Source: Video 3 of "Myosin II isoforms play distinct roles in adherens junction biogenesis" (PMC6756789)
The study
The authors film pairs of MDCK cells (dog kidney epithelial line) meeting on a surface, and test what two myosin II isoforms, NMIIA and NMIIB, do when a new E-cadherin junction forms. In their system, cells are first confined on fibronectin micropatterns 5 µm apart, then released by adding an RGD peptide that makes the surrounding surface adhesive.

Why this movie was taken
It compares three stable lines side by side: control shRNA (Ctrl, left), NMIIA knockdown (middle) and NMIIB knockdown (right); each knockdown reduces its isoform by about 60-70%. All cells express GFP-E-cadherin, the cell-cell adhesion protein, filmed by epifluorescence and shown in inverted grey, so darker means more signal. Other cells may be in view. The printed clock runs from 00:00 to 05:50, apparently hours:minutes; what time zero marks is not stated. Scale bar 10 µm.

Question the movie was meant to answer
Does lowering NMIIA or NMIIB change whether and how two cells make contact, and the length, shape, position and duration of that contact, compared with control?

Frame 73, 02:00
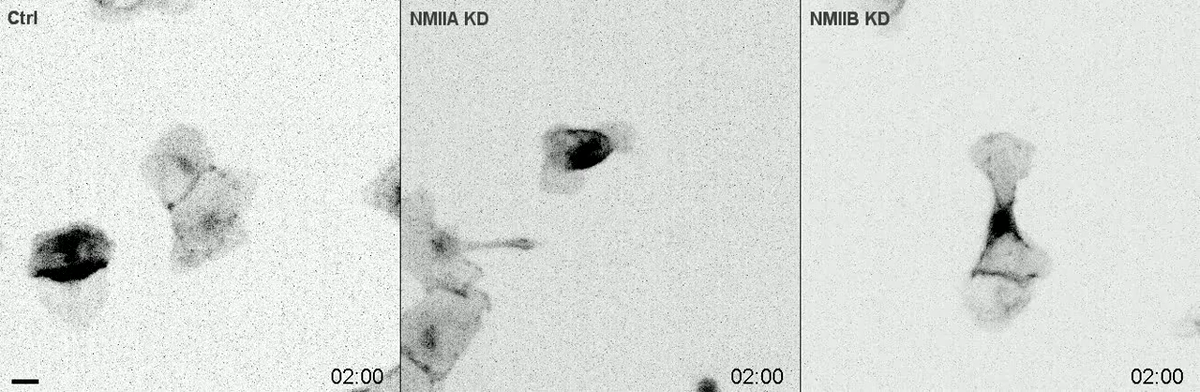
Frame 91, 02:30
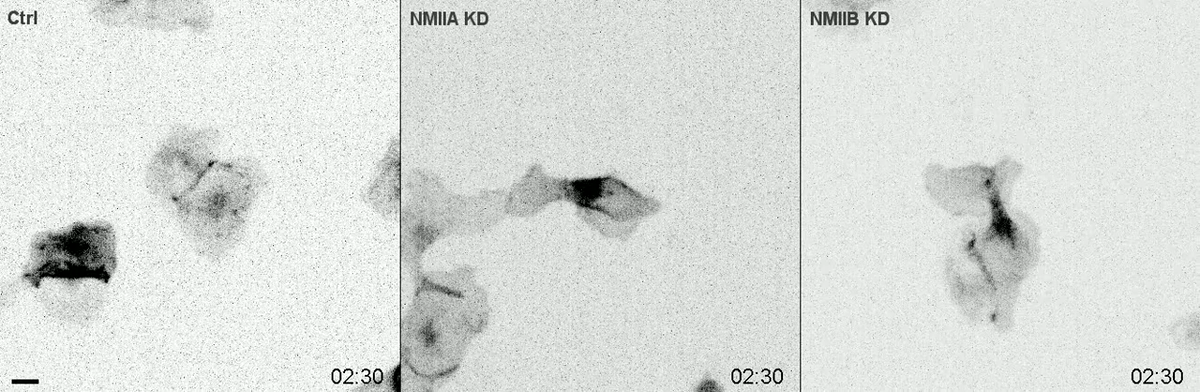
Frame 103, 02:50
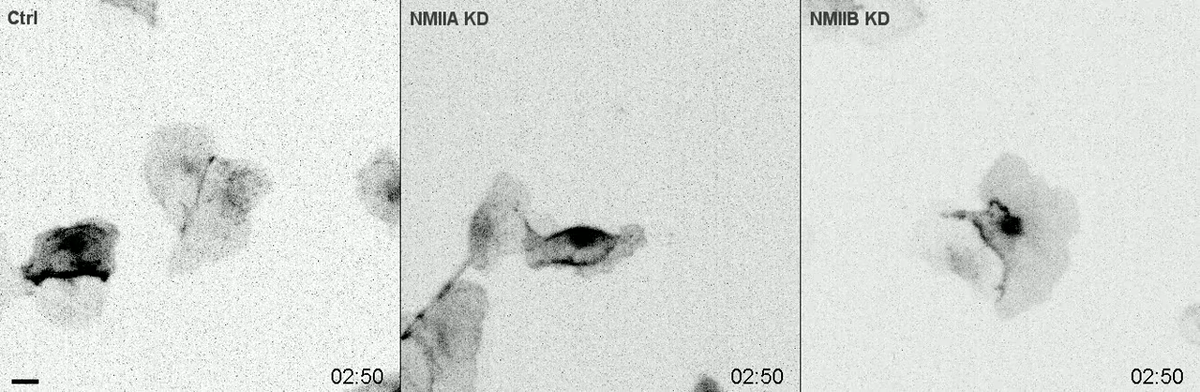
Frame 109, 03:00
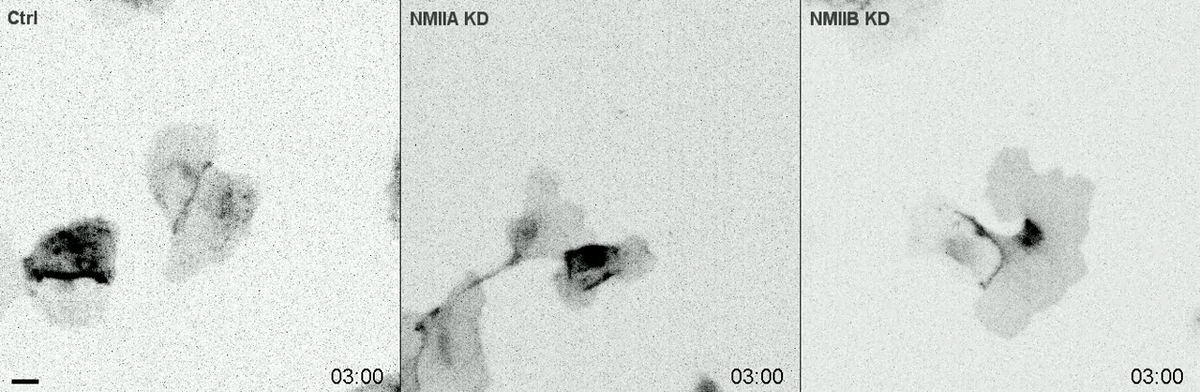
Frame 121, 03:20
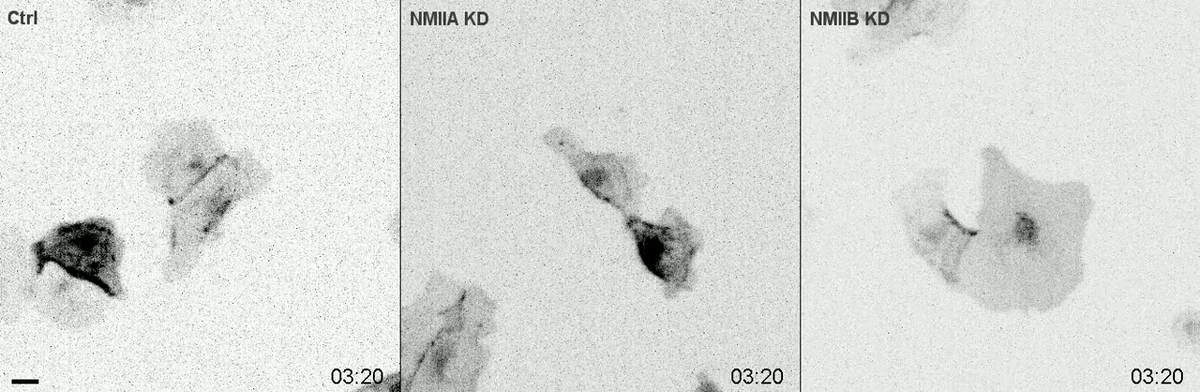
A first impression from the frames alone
The faint partner makes about half an orbit around the brighter cell, in one direction, then stalls with contact kept. Seen: at 02:00 the partner lies below the brighter cell. By 03:00 it lies beside it on the left, by 04:00 to the upper left, and from about 04:40 it sits above and stays there. The dense centre of the brighter cell moves much less, so most of the change is the partner travelling around it by tens of micrometres. The notes described bending and sliding but not a one-way half-turn. In the upper control pair the junction only rocks through a modest angle. Known: epithelial doublets can rotate when confined, but here the cells are free. Inference: a junction under low or uneven tension may let one cell crawl round the other while staying attached, so the bent shape of the line could be caused by orbiting rather than by defective junction tension alone.

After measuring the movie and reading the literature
Touching cell makes half a turn round partner
In the one pair of myosin IIB-depleted kidney cells in this movie, the fainter cell crawled almost half-way round its brighter partner in about three hours without letting go, an extreme case of the junction turning that the paper already plots for many pairs, and with no sign here that the turning is what bends the junction.

The tests that could show a cause (many tracked pairs, labelled nuclei, blocked turning, NMIIB rescue) cannot be run on this material. What follows is one NMIIB-knockdown pair.

The movement is real. The faint partner starts below the bright cell at 02:00, passes its left side and ends above it. The axis between perinuclear E-cadherin spots turns 175 degrees clockwise by 05:20, with 19 of 20 steps one way. Cell-body centroids give 167 degrees, 13 of 17 steps one way, and the junction's midpoint agrees. The partner's body travels 70 um net and the bright cell's 3 um, although the bright perinuclear spot wanders over a 79 um path. Turning slows from 84 to 35 degrees per hour, nearly stops after 04:40, and reverses slightly at the end, with the contact kept.

That orbiting bends the junction is not supported. The line is no straighter after turning (0.82) than during it (0.87), and straightness does not follow angular speed, present or up to 40 minutes earlier. Two things count the other way: the junction does straighten 40 minutes after turning slows (0.88-0.94 from 05:20), as slow relaxation would predict, and the paper finds bending and turning raised together in NMIIB knockdown. With one pair and hand-marked ends, the idea is unsupported, not disproved.

Turning is not confined to the knockdown. Of two control pairs in the movie, the upper one only rocks, but the lower-left one turns its junction about 90 degrees one way, with a third cell joining. The NMIIA-knockdown pair swings both ways and parts. The untreated pair of Video 1 barely turns. The one-way run is very unlikely for memoryless steps and less so if headings persist for half an hour, a persistence that I assumed rather than showed.

The paper already holds the core. It says that NMIIB-knockdown junctions deviate more from their initial orientation, plots this for 32 knockdown and 35 control pairs, and shows this very pair with arrows. Deviations near or above 180 degrees appear in both groups. Its model attributes wavy junctions to disorganised junctional actin and lamellipodial extensions, without orbiting. It does not, in the passages read, say which cell travels, which way, or when it stops. Zebrafish hair-cell pairs that turn half-way and stop and rotating unconfined T84 colonies are the nearest other cases.

Likeliest, and inferred: attached, crawling cells slid round each other, an extreme case of the reported spatial instability. Whether NMIIB loss changes the persistence of turning rather than its speed is open, and tracking the authors' existing pairs would settle it.

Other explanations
1. Orbiting bends the junction (the first reader's inference), about 15%. Against: over 21 images straightness and angular speed are uncorrelated (Spearman 0.16, p 0.50; 12 jittered repeats -0.12 to 0.31), also using speed over the previous 10-40 min (0.15 to 0.23, all p > 0.3), where the idea needs negative values; straightness averages 0.87 while turning (02:00-04:30) and 0.82 afterwards, the difference staying 0.01 to 0.09 under jitter. The fastest image (02:00, 157 deg/h) is 0.97 straight. For: 70-90 min bends of 0.66-0.83 (04:40-05:10) give way to 0.88-0.94 at 05:20-05:50, which a slow relaxation after turning would also give; images at 127 and 83 deg/h are bent (0.83, 0.80); the paper finds bending and turning both raised in NMIIB KD (Fig 2g,h). One pair, 21 serially dependent images, hand-marked ends: a lack of correlation is not proof.
2. Low or uneven junction tension permits orbiting, about 30% as a contributor: not measured here. Fig 6d shows parallel and perpendicular stress no longer differing in NMIIB KD, which fits but does not test it.
3. Confined-doublet type of co-rotation about a shared centre, about 10%: the bright body moves only 3 um net, the cells are unconfined and unequal.
4. Drift, focus or frame repeats, <2%: a relative angle is immune to translation; repeats were removed.
5. Landmark error or identity swap, <3%: three landmark sets agree.

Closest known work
Nearest: PMC6756789, the source (passages read, six figures viewed): same pair, same turning, measured as junction angle. Left over: which cell travels, its direction and time course, in one pair.
PMC10259515 (opened, passages): zebrafish hair-cell pairs invert by up to 180 deg and stop; it reviews in vitro pair rotation (Huang 2005 and others, not opened) as needing confinement, persistent motility and adhesion, with a sigmoid interface linked to handedness. Same: half-turn, then stop, junction kept. Differs: in vivo, sibling cells, no myosin test. The interface-handedness link means that a tie between turning and junction shape is itself a known idea.
PMC9943890 (opened, passages): free T84 epithelial colonies rotate without confinement. Differs: colonies, not pairs.
PMC5161303 (abstract opening only): modelled colliding cells reverse, stick or walk past each other.
PMC3142163 (abstract opening only): myosin II isoforms and junction movements in confluent monolayers.

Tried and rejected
Bending follows turning, now or up to 40 min earlier: no correlation. One-way run beyond chance: yes for memoryless steps, weaker with assumed memory, undecidable at 40-50 min. Seeded watershed segmentation: failed, discarded. NMIIA-KD comparison: axis swings 173 -> 134 -> 218 deg in 1 h, reversing, then the cells part. Nuclear axis in Video 2: cells separate and leave the field, so not used. An earlier statement of mine that several of the fastest-turning images were among the straightest was wrong: only 02:00 is. Searches for papers on NMIIB and doublet rotation gave no direct match; classic doublet papers were not reached, so absence in print is not claimed.

